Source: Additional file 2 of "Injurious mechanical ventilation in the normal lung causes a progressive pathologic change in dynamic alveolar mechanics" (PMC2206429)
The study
The authors open the chest of anaesthetised, paralysed adult male Sprague-Dawley rats, ventilate them for 90 minutes with different pressure settings, and film alveoli just under the lung surface to measure their area at peak inspiration and end expiration.

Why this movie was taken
It is the example from the high pressure/low PEEP group (control pressure 45 cmH2O, end-expiratory pressure 3 cmH2O); a companion movie shows a normal lung. The time point within the protocol is not stated. A single view through an epi-illuminated video microscope, in natural colour with no fluorescent marker; inflated alveoli appear as individual circles or spheres. A coverslip held by gentle suction (5 cmH2O or less) keeps the lung in place. Depth of field is about 70 µm and a full field is 1.22 × 10^6 µm²; no scale bar or clock is visible in the frames seen. Ventilation is 20 breaths/min, inspiratory:expiratory ratio 1:2; frame interval not stated.

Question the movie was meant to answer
How do the number, size and shape of visible alveoli behave over the breathing cycle under this ventilation?

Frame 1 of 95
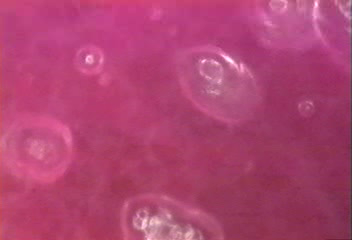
The subject is the outermost layer of a living rat lung, where alveoli meet the pleura. Each alveolus is an air pocket enclosed by a thin, capillary-rich wall of flat type I cells and surfactant-secreting type II cells. Surfactant lowers surface tension as the alveolus shrinks, and neighbouring walls tether one another, so in normal lungs subpleural alveoli stay open, packed side by side, and change size only modestly with each breath. The experiment strains both safeguards: a control pressure of 45 cmH2O stretches the tissue, while a PEEP of only 3 cmH2O gives little support at end expiration. In general, such ventilation can cause capillary leak and impair surfactant, making alveoli prone to close and reopen.

Here the lung surface is already sparsely and unevenly aerated. A few air spaces, from tiny circles to large ovals, stand apart in broad tissue with no visible alveolar outlines. That intervening tissue is probably collapsed or fluid-filled, because air-liquid interfaces make the outlines; air spaces deeper than the roughly 70 µm focal depth would also be missed. The smallest circles could be barely open alveoli or bubbles in fluid. This looks like a low-volume state, but one frame cannot fix the breathing phase or show whether the airless regions can reopen.

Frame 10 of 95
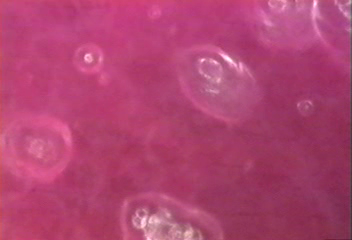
The lung surface is mechanically quiet over this interval: the air spaces keep their size, shape and number, and the whole tissue shifts only very slightly, so no alveolus opens or closes. Expiration takes about two of every three seconds, so this is probably the low-pressure part of the breath. A pressure-controlled breath can also plateau at peak inspiration, however, so the phase remains unproven.

The smallest air pockets persist beside much larger ones. If surface tension alone acted on freely connected bubbles, the small ones would tend to empty into the large. Their stability may reflect remaining surfactant and wall tethering, or air trapped behind fluid-filled or closed airways; the short interval cannot separate these. I would soften my earlier remark about the intervening tissue: it shows a few very faint curved outlines, perhaps deeper or flooded alveoli, but none becomes a clear air space here.

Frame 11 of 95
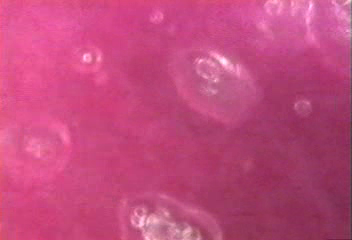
The lung surface has left its quiet phase and begun to deform, most likely because a new inspiration is starting to load the tissue. This is not a simple slide. Most air spaces move slightly one way, the wall of the large space at the upper edge moves farther, and a small pocket nearby shifts in a different direction and becomes clearer. The large central oval may be slightly wider, but its softened edge makes that uncertain. Uneven strain of this kind would fit aerated spaces pulling on stiffer, airless tissue.

The tissue also pales, mainly on one side. Rising airway pressure could be squeezing blood from the wall capillaries or driving air in beneath the pleura, but a tilt of the surface toward the lamp and out of focus would look similar. No new alveolus has clearly opened. If this is inspiration, the preceding stillness was probably end expiration, as suggested earlier.

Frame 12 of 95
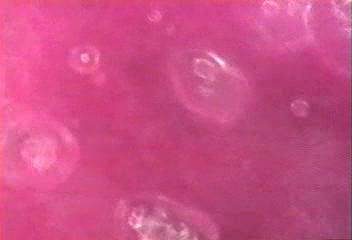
Inspiration probably continues, and its load is reaching the air spaces unequally. The large alveolar space at the left edge seems to expand: its inner-facing wall advances into the neighbouring tissue while most other structures drift the opposite way, so drift alone cannot explain it. Its bright core also broadens, which may reflect a changing surface curvature rather than more air. The central oval does not follow; its far side draws in, weakening my earlier suggestion that it was widening, although sharper focus may contribute. The small round pockets barely change size, as expected if they are trapped gas or lie behind blocked airways.

Near the upper edge, a rounded outline becomes more distinct, perhaps an air space filling or rising into focus. The airless-looking tissue at lower right pales diffusely without forming alveolar walls. Blood squeezed from capillaries or air moving in beneath could do this, as could a tilting surface, so recruitment is not yet shown.

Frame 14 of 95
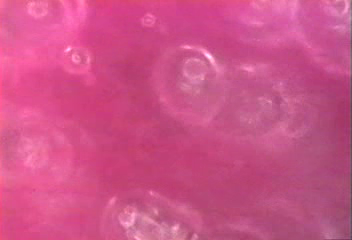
Part of the airless-looking lung surface now opens, in two places at once, the first good evidence of recruitment in this movie. Beside the central oval, the small round pocket gives way within one frame to a ragged, textured patch, which becomes a broad, faintly rounded space by the next. In that same first frame a large ringed air space appears just above the larger upper-left pocket, where the tissue was featureless one frame before. That pocket stays sharp and gains a bright glint on the flank facing the newcomer, so real opening is more likely than a change of focus.

Such abruptness fits airway pressure breaking a liquid seal or peeling apart collapsed walls; in models, flooded airways peel open rapidly once a threshold pressure is passed (PMC4614491). The replaced pocket was probably residual gas in a closed or flooded alveolus, so it was not permanently isolated.

The central oval narrows and rounds as its neighbour appears. The expanding space probably pushes on it through shared tissue, while its own filling lags behind a narrowed or fluid-plugged airway. Faint arcs at lower right may be opening or rising into focus. The left-edge space blurs, but its inner wall drifts less than the tissue, so its expansion may persist. Continued inspiration now seems likely.

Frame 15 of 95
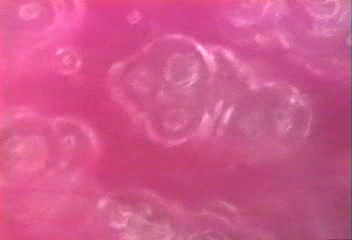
Recruitment is now spreading through a cluster of neighbouring alveoli. The central air space, which lagged a moment ago, grows about half again as wide within one frame and changes from an oval to a lobed outline. Its two new lobes each have their own inner reflection, suggesting separate curved surfaces, so probably several alveoli are popping open around a shared duct rather than one alveolus simply stretching. Its narrowing was therefore brief, consistent with an airway obstruction that has now given way.

The adjoining patch gains a firm scalloped border, confirming it as aerated space. Bright streaks between the two may be folded walls unfolding or fluid films. At the left edge, a second rounded unit with its own reflection appears against the inner side of the existing space, so a neighbouring alveolus has probably opened there too.

The small upper-left pockets do not grow, and airless-looking tissue still separates the clusters. Units thus appear to open at different pressures or after different delays, which would concentrate strain at their borders.

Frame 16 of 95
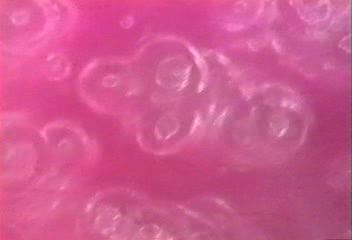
The alveoli of the central cluster keep filling, and they do so as separate units. The left lobe advances farthest, well beyond the general tissue drift, while the lower lobe bulges outward and the upper one changes little. The outline becomes a three-lobed shape with a deepening notch between the left and upper lobes. Such a notch would form where a septum tethers the surface while air pushes out on either side, supporting several alveoli around a shared duct. The uneven growth suggests they still differ in opening pressure or compliance.

The adjoining patch rounds up at its far end and gains a crisp inner reflection, so it too is becoming a taut, curved air surface. Spaces along the upper right and lower edges also sharpen into rounded units, by filling or rising into focus.

The small upper-left pockets barely enlarge, and airless-looking tissue still separates the clusters. Inspiration is therefore expanding units that are already opening, leaving their neighbours behind.

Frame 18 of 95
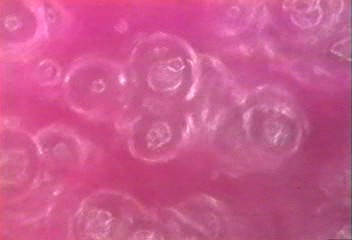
The central cluster is resolving into individual alveoli as air pressure rounds each one against its neighbours. The left unit, previously one lobe of a shared outline, is now almost a complete circle with a wall of its own facing the upper unit, and its outer edge advances about twice as far as the general drift. The lower unit also moves away from the upper one. Separate chambers divided by septa therefore look more likely than one large overstretched space, and the wall was probably slack or out of focus before.

In the adjoining patch, a curved inner wall emerges, so a smaller alveolus may be tightening within or beneath it. The alveolus at the lower edge widens and rounds too.

Growth is now gradual rather than abrupt, suggesting these units are past their opening pressure and are simply inflating. The small upper-left pockets still do not grow, and no clear alveoli appear in the intervening tissue, so recruitment remains patchy.

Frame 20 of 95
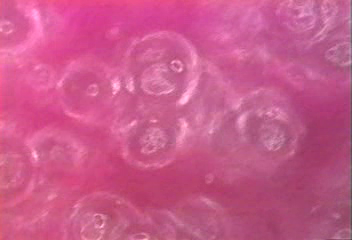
The central alveoli are still inflating slowly while becoming more distinct from one another. The lower unit's outer edge advances about twice as far as the surrounding drift, and a short bright cap appears on its side facing the upper unit, so its ring is nearly closed. The upper unit's far wall holds its ground or advances slightly against the drift, which suggests modest real growth. The left unit mostly rides along with the tissue, so its expansion may be levelling off.

Between the left and upper units, one bright glint becomes a pair. If each marks its own air surface, a band of tissue or fluid separates them, perhaps thicker than the single thin septum I implied earlier; an obliquely viewed wall could look similar.

The streaks toward the adjoining patch fade, perhaps as folds flatten, though focus is also softening. A tiny ringed pocket sharpens below the cluster, but the surrounding tissue still shows no broad opening.

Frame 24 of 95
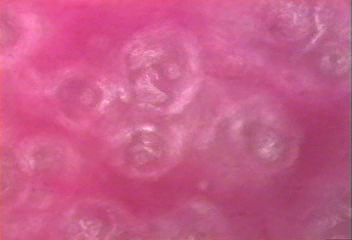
The central alveoli now seem to be near the end of their filling and mechanically distinct. Between the left and upper units, the left glint lengthens into a curved arc facing its partner, so each alveolus has its own wall with tissue or fluid between. That favours the thicker partition suggested last time. The lower unit's bright cap broadens, and a faint border forms along the upper unit's underside, nearly closing both rings. The upper unit's far wall holds position while nearby tissue drifts away, so it may still be gaining slightly; the left unit does not widen.

The upper unit's smooth inner reflection becomes irregular and creased, meaning its surface is no longer evenly domed. Uneven septal pull, fluid film or pressing against the coverslip could do this, as could early slackening. Because focus also softens across the field, probably as the lung surface rises or falls, the fading small pockets are not evidence of closure. No alveolus clearly opens or collapses, and the airless-looking tissue remains unrecruited.

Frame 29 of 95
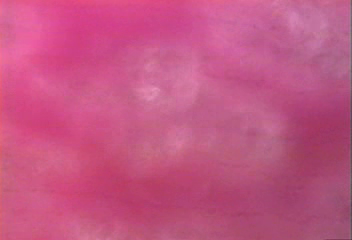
The lung holds near peak inspiration, then abruptly begins what is probably expiration. Through the hold the central alveoli keep their size and their separate walls, so pressure and tissue recoil seem balanced. The upper unit's creased surface persists too, so I would drop early slackening as its cause; uneven septal pull or a fluid film fits better.

Release is far faster than the late filling. Within two frames the left and lower units lose their rings, while the upper unit and adjoining patch linger as haze. The patch's far edge retreats toward the cluster and the upper unit may narrow, both fitting elastic recoil as airway pressure drops toward the low PEEP. Collapse is not yet proven, because the whole surface defocuses, probably as the lung moves away from the focal plane. The uneven fading could mean that units empty at different rates, or simply that the surface tilts. Whether these alveoli stay open must await refocusing.

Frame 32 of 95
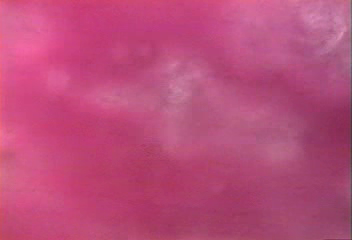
The alveoli recruited during inspiration are now probably emptying, and the upper central unit gives the best evidence. Its broad, round outline shrinks within three frames to a narrow, ragged patch, as its inner side moves in farther than the tissue drifts. Elastic recoil and surface tension at low PEEP would fold the walls this way, and the patch resembles the crumpled texture seen when its neighbour first opened. The left unit flattens to a thin pale streak, another sign of walls folding together, and the lower unit fades almost completely.

Focus is still poor, but it is partly returning: the small upper-left pockets reappear and a curved wall sharpens at upper right, while the central rings do not. That makes real deflation more likely than blur alone, though focus recovers unevenly. The surrounding tissue also darkens, perhaps as blood refills capillaries or less air scatters light.

The adjoining patch's far edge now simply moves with the tissue, so its earlier retreat is weak evidence of recoil; the patch may still hold air.

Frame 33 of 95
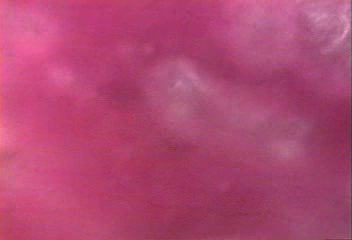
The recruited cluster appears to be losing units selectively, which now looks like derecruitment. The left unit's pale haze vanishes within one frame and darker tissue takes its place, while the small upper-left pockets nearby become slightly clearer. Defocus alone would therefore have to be very local. More probably, low airway pressure has let its walls fold together or fluid reseal it, removing the air-liquid interface that scattered light.

The upper unit does not follow it into collapse. The narrow ragged patch gives way to a smoother, broader oval with a small central reflection, its left side reaching out against the rightward tissue drift. I would therefore correct my last note: the crumpled texture was a passing stage, not the unit's final deflated shape. The oval resembles the single central air space seen before inspiration, so the cluster may be returning to that state.

The adjoining patch keeps a bright spot at its far end, possibly residual gas. Its borders remain too blurred to call it closed.

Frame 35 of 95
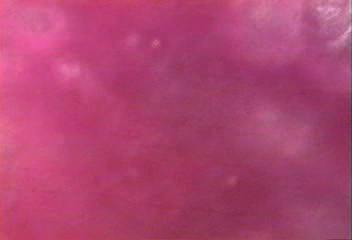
The central cluster now appears to lose its last large air space, the strongest sign of derecruitment so far. The upper unit's oval and its small inner reflection give way to a single bright streak within one frame, and by the next only dusky tissue remains. The streak is probably the last fold or fluid-lined edge still reflecting light as the walls come together. Meanwhile the tiny pockets above the cluster and below it sharpen, so blur alone is a poor explanation, although a local dip of the surface below the focal depth is still possible.

The adjoining patch loses its bright end spot but keeps a soft pale haze, so it may be emptying more slowly or holding air deeper down. The tiny pockets persist without shrinking, as expected of trapped gas.

My last note was premature: the oval was not a stable return to the pre-inspiration state but a passing stage. Whether that air space reappears by end expiration remains open.

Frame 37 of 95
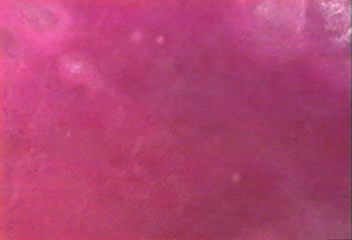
The last recruited unit of the cluster now appears to close. The pale haze of the adjoining patch disappears within one frame, leaving tissue like its surroundings, though video compression may exaggerate the suddenness. The small pocket just below it sharpens over the same interval, so general blur is an unlikely cause. Walls folding together, or fluid resealing the unit, would remove its air-liquid interface. I suggested the patch might still hold deeper air; if so, none is now detectable.

The central air spaces do not reappear even as fine detail returns around them, which strengthens the case for derecruitment. The cluster seems to have closed unit by unit, with this patch, the first to open, the last to fade.

Closure is not universal. The ringed space at upper left and the crumpled space at upper right grow clearer, and the tiny pockets keep their size, so some units probably retain air. Delicate lines now visible in the airless-looking tissue may be folded septa or small vessels.

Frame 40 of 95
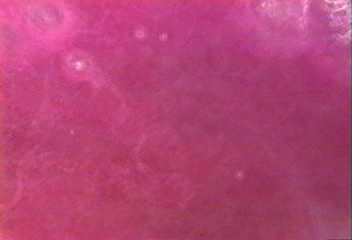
The recruited cluster stays closed while the lung surface settles into what is probably the low-pressure part of expiration, but another recruited unit stays open. The rim of the upper-left air space returns, in tissue that looked airless before this inspiration. It is smaller than at peak inspiration, so this unit appears to have deflated without closing. Recruitment and collapse are thus not an all-or-none property of the region: this unit probably has a lower closing pressure, better surfactant or gas sealed in behind it.

The tiny gas pockets sharpen into fine rings with central glints, yet no central alveolus or adjoining patch returns. Because such small air-liquid interfaces are now resolved, defocus is an even weaker explanation for the missing alveoli; closure by wall folding or fluid fits better, although air below the focal depth would still escape notice.

The pockets drift together with almost unchanged spacing, so this part of the tissue is moving rather than visibly recoiling further. They neither empty nor grow, consistent with gas sealed off from the airway. The central oval seen before inspiration is still absent. Either the cluster closes more completely on this breath, or the oval returns later in the cycle.

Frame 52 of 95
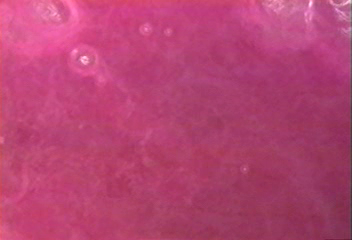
The lung surface is now slowly settling at low airway pressure, with the recruited cluster still closed. The remaining pockets and neighbouring air spaces drift together with nearly unchanged spacing, and the drift slows toward the end. This fits the tail of expiration, when fast elastic emptying has given way to slow viscoelastic creep.

The small pockets show no convincing volume change. One of the close pair sharpens into a ring with a central glint while its partner softens, so they probably lie at slightly different depths as the tissue creeps through focus. The larger pocket gains a crisp double rim, and the upper-left air space a clearer boundary, probably for the same reason. Both still hold air, presumably behind sealed airways or in units that resist collapse.

No central alveolus appears despite this shift in focus, further supporting derecruitment. The pre-inspiration oval is also still missing, so a return during this quiet phase looks less likely; its earlier presence may mean that closure varies between breaths.

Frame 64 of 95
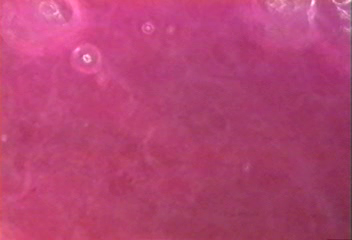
The lung surface stays in the quiet, low-pressure part of the breath, with the recruited cluster still closed and no new alveolus opening. The companion movie of a normal lung repeats its breath every 90 frames, with the tissue displaced for about 16 of them. At 20 breaths/min that makes each frame about one thirtieth of a second. If this movie runs at the same rate, inflation from frame 11 to 27 lasted about 0.6 s, the lung has now been released for about 1.2 s, and the next inspiration is not due until about frame 101. The remaining air spaces creep together by only a small fraction of an alveolar width, keeping their spacing, so recoil seems nearly spent.

The larger pocket's rim becomes crisper, while the pocket below the cluster loses its ring and fades to a smudge. Such opposite, gradual changes suggest shifting focus at different depths rather than gas moving between units, although slight loss of gas from the lower pocket cannot be excluded.

The central oval has not returned. It was last seen just before inspiration, a later phase of the breath than this one, so its absence here does not yet prove that closure varies between breaths.

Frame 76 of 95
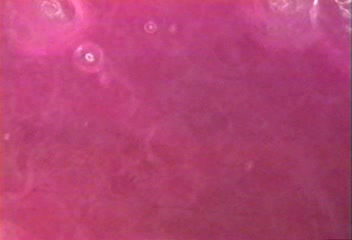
The lung surface remains at low airway pressure, with the recruited cluster closed and no new alveolus opening. The small pockets keep their size and spacing while nearly all the tissue creeps the same slow way, about a tenth of the larger pocket's width. With no sign of progressive shrinkage, these pockets still look like gas sealed off from the airway, perhaps stabilised by remaining surfactant or stiff surroundings. The upper-left unit recruited on this breath also stays open.

No new breath comes, as expected if this rat shares the 90-frame cycle of the companion movie. The deflated phase has now lasted about 1.6 s. The inflated phase was therefore much shorter than the stated 1:2 ratio alone would give, perhaps because the tissue moves late in the pressure rise.

Faint arcs within the airless-looking tissue travel with it, so they are probably real structures such as flooded alveoli, folded septa or vessels. None gains the bright reflection of an air surface. The absence of reopening during this longer quiet period suggests that these units need a higher pressure than PEEP supplies.

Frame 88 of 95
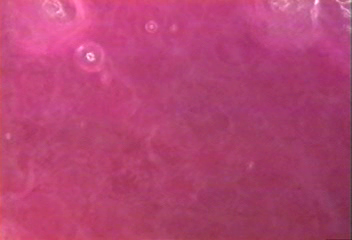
The lung surface stays at low airway pressure, and the recruited cluster remains closed. The larger pocket and the ringed pocket near the upper edge keep their size and central reflections, and they creep with the surrounding tissue by only a few hundredths of an alveolar width. Slow creep without shrinkage fits viscoelastic settling around gas that cannot easily leave. Gas loss too slow to see over this interval would look the same.

One faint speck below the larger pocket behaves differently, sliding gradually against the tissue drift while its neighbours move together. It is probably not anchored in the lung; a microbubble or particle in the fluid film under the coverslip is one possibility. I would therefore not count every tiny bright spot as residual alveolar gas, although the ringed pockets remain good candidates.

The faint arcs gain no air-surface reflection, so the low pressure still does not reopen this region.

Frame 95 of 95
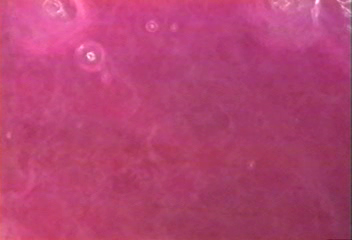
The lung surface ends the movie still at what is probably low airway pressure: the recruited cluster remains closed, no alveolus opens, and no second inspiration begins, since none is due until about frame 101 if the breath lasts 90 frames. The ringed pockets keep their size and central reflections and creep only barely with the tissue, so their gas still appears sealed in or otherwise stable. The faint speck below the larger pocket keeps sliding the opposite way, which supports my view that it is not anchored in the lung.

These last frames should match the phase of the first few, one breath later. Pockets and faint arcs have returned to nearly the same places in similar focus, yet the central oval is gone and the upper-left unit, absent at the start, is open. The set of open alveoli has therefore changed from one breath to the next.

Over this one visible breath, the central alveoli popped open abruptly, inflated unequally as separate units, then vanished one by one, while the upper-left unit opened and stayed open and the small pockets hardly changed size. This fits unstable alveoli that open under high pressure but that the low PEEP mostly cannot hold open, probably through surfactant dysfunction, flooding or both. Because no further breath is seen, the movie cannot show whether the same units reopen each cycle.

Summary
Subpleural alveoli stay open when surfactant, tethering by neighbouring walls and end-expiratory pressure outweigh surface tension and recoil. Here that balance fails in part of the lung surface. No clock is shown; if the breath lasts 90 frames, as in the companion movie of a normal lung, each frame is about one thirtieth of a second.

Until about frame 10, a few separate air spaces persist in largely airless-looking tissue. Probable inspiration begins near frame 11. At frame 13 a small gas pocket beside the central oval opens abruptly and a large unit appears at upper left; by frame 15 the oval has become a lobed cluster and a unit has opened at the left edge. The cluster's units become distinct and inflate unequally until about frame 24, while most tissue between clusters stays closed.

Probable expiration begins at frame 28, after about 0.6 s of inflation. The surface defocuses and the cluster's units fade one by one; by frame 36 the cluster is gone. The upper-left unit shrinks but stays open. From frame 40 to 95 the tissue only creeps. Sharp rings around small pockets make blur alone an unlikely explanation for the missing alveoli, which have probably collapsed or flooded. In a similar rat study, alveoli at 3 cmH2O PEEP also collapsed at end expiration, apparently by folding of their walls (PMC2556747). No second breath is seen; none would be due until about frame 101.

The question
The movie answers it partly. Over one probable breath, visible alveoli increase in number (frames 13–24), then decrease (frames 28–36). Recruited units also grow, and the oval becomes a lobed cluster and then separate, nearly circular alveoli. After expiration most disappear rather than merely becoming smaller (frames 40–95); the upper-left unit is an exception, and small pockets hardly change size. The normal lung in the companion movie keeps its field packed with alveoli throughout. The behaviour here is therefore unstable and uneven, consistent with opening and closure under high pressure and low PEEP.

The limits are the missing pressure trace, the defocus during deflation (frames 28–34), the shallow focal depth and the single breath. Repeated cycling, and the ventilation setting as its cause, are not shown.

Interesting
1. The set of open air spaces differs before and after the breath. The pockets and faint arcs return almost to their starting places and focus, yet the central oval and the spaces at the left and lower edges, present at frame 1, are absent at frame 95, while the upper-left unit is present only afterwards. These frames should be at nearly the same phase, one breath apart, so both closure and lasting recruitment may vary between breaths. Confidence is moderate; filming many breaths with a pressure trace and focal stacks would test it.

2. One small pocket becomes an open alveolus (frame 13), while others keep their size. They may be gas behind fluid plugs with different opening pressures. Confidence is low to moderate; stepwise inflation with optical coherence tomography could distinguish plugs, collapse and free bubbles.

3. Two units that open in the same frame have different fates: the adjoining patch outlasts the rest of its cluster but closes by frame 36, while the upper-left unit stays open. Opening pressure alone therefore may not predict closing pressure; local surfactant, fluid or tethering may differ. Confidence is low, from one breath with blurred deflation; tracking each unit's pressures before and after surfactant treatment would test this.

